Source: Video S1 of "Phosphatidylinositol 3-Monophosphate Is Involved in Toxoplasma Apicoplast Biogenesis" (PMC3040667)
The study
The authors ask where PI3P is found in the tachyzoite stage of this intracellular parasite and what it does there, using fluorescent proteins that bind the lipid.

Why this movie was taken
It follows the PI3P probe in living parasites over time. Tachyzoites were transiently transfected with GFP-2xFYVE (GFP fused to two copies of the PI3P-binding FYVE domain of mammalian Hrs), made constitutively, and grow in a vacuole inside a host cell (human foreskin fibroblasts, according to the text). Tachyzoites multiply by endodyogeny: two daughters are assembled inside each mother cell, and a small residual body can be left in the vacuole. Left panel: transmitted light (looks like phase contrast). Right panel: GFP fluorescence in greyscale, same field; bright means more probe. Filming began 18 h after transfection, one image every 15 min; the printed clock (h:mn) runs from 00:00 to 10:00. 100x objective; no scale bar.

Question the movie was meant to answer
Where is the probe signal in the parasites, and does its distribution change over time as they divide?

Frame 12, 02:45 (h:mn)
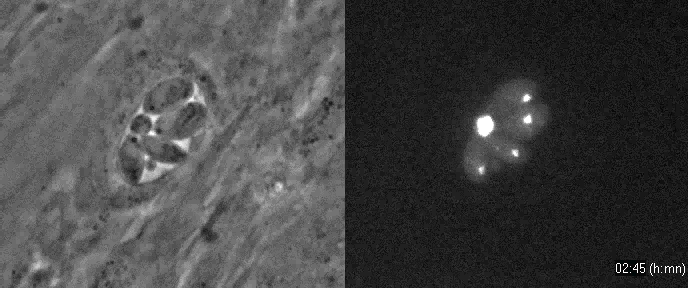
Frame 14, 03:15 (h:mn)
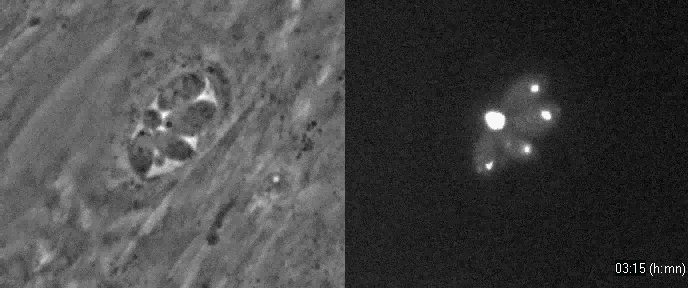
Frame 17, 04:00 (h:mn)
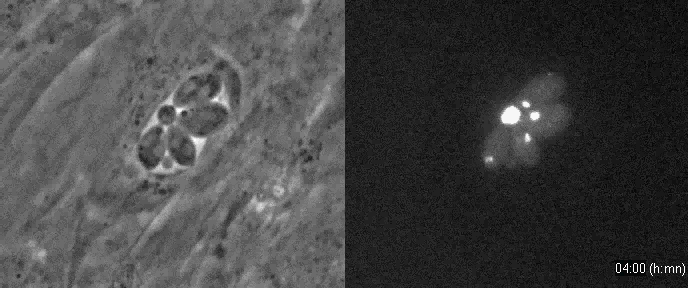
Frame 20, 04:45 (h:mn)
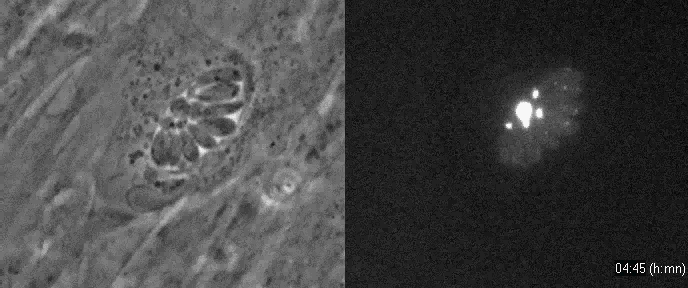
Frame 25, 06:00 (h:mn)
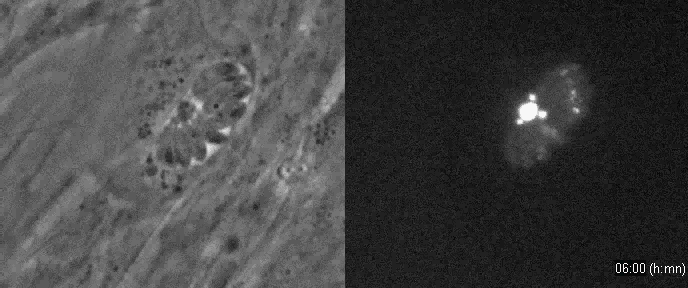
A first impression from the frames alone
The main PI3P-probe compartment of all four mothers moves to the inner end and is left behind instead of passing to daughters. Seen: each mother has one main spot at or near its outer end until 03:29. Between 03:29 and 04:29 all four end up beside the mass. About eight daughters emerge around them without visibly taking them in, and none splits to match daughter number. Known: a single-copy apicoplast should divide and be inherited by both daughters. Inference: the main spot is not simply the apicoplast. It is probably apicoplast-adjacent membrane, or probe-loaded material, that the mother discards, which would amount to selective exclusion during endodyogeny. Partial sharing below detection is possible.

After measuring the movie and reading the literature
Mother parasites leave their PI3P spot behind
In this movie all four dividing Toxoplasma mothers lose their single bright PI3P-probe spot to the central leftover body while small new spots appear in the daughters, and the source paper already reports exactly this from the same movie.

Toxoplasma builds two daughters inside each mother, so what is not packed into a daughter stays in a residual body. The first reader saw the main PI3P-probe spot of all four mothers move to the inner end and stay behind. That is real, in 4 of 4 mothers of this vacuole. In frames 13-15 each mother has one main spot 41-55 px from the central mass. One has jumped inward by frame 16, three by frame 17 and all four by frame 19. The share of punctate signal away from the mass drops from 77% to 2% by frame 20, then partly recovers as small dim dots appear in daughters. None of the four is seen to split. The staggered, cell-by-cell timing argues against drift or focus.

It repeats in the one other recording, where an inducible probe is filmed with an apicoplast marker. All four green spots of the tracked vacuole end in one hub by about 310 min, while about 7 of 10 red dots lie outside the hub, in the daughters. One green-only neighbour vacuole converges too; another is incomplete when last seen. This supports the inference that the spot is not simply the apicoplast, though some apicoplast marker goes with it.

What is untested is the cause. 'Selective exclusion' as active sorting is not shown. The probe itself disturbs the apicoplast and is not tolerated constitutively, so an unperturbed parasite might behave differently. Extra dim dots, clipped signal and 15-min sampling leave minor inheritance, or loss and regrowth, possible.

The source paper already says all of this. Its Results state that the dot moved to the residual body at a discrete step in all dividing transfected parasites, with new dots in daughters. The legends of Figure S1 and of this movie describe the whole apical label collapsing into the residual body. Figure 2B shows it with the apicoplast marker, and Figure 5E shows probe-labelled vacuoles in the residual body. The non-binding mutant is diffuse in still images, which partly answers the reader's proposed check.

One small point is not in the passages read: three of four mothers move the spot before a cleft is visible in phase. The second recording could not test it, so it stays a hint. A later study with the same reporter places it mainly at the apicoplast; maternal micronemes pass through the residual body and are reused, so reuse of this material is not excluded. Verdict: observation confirmed, interpretation partly supported, already one of the paper's stated results.

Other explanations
1. The discarding is caused by probe overload rather than normal PI3P behaviour (concerns cause; compatible with the above). For: constitutive expression is not tolerated; the probe drives vesicle build-up and apicoplast loss; the authors note no GFP in the residual body of the tracked vacuole at 120-200 min after Shield-1, before that division. Also, PI3-kinase inhibition puts an apicoplast in the residual body (Fig. S7), so disturbed parasites discard material there. Against: nothing supplied tests it. About 0.5.
2. The spot is the apicoplast itself. For: FNR overlap at low expression, partial FNR co-transfer. Against: about 7 of 10 red dots stay outside the hub. About 0.05.
3. Part of the spot is shared with daughters as small vesicles. For: dim outer dots appear as main spots leave; some dim dots are already there in frame 16; maternal micronemes are recycled through the residual body (PMC6744512). Against: outer signal falls to 2% before recovering; the paper reads the dots as de novo. A minor contribution about 0.2.
4. Focus or drift. Against: staggered jumps relative to the mass, repeated in a second recording. Below 0.03.

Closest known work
Nearest: PMC3040667 (opened; the source). Same movie, event and conclusion, plus apicoplast marker and EM. What is left: only the sub-hour stagger between sister mothers and a possible lead over the visible cleft.
PMC9624415 (opened at passages; TgVPS15): same DD-GFP-2xFYVE reporter, mainly at the apicoplast; the passages read do not describe collapse into the residual body.
PMC6744512 (opened at passages): maternal micronemes recycled through the residual body on F-actin. Same destination, different cargo, returned to daughters.
PMC5666157, PMC4134349, PMC10653800: abstracts only, related context.

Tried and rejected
Drift and repeated-frame explanations: rejected. Main spot is simply the apicoplast: rejected from Video S3. Intensity conservation between spots and mass: unusable because of clipping, and the total punctate measure fell. Fusion of daughter dots over frames 28-41: image blurs and dots are too few to score. Jump-before-cleft test in Video S2: not readable. Searches gave no other paper on a PI3P compartment collapsing into the residual body.

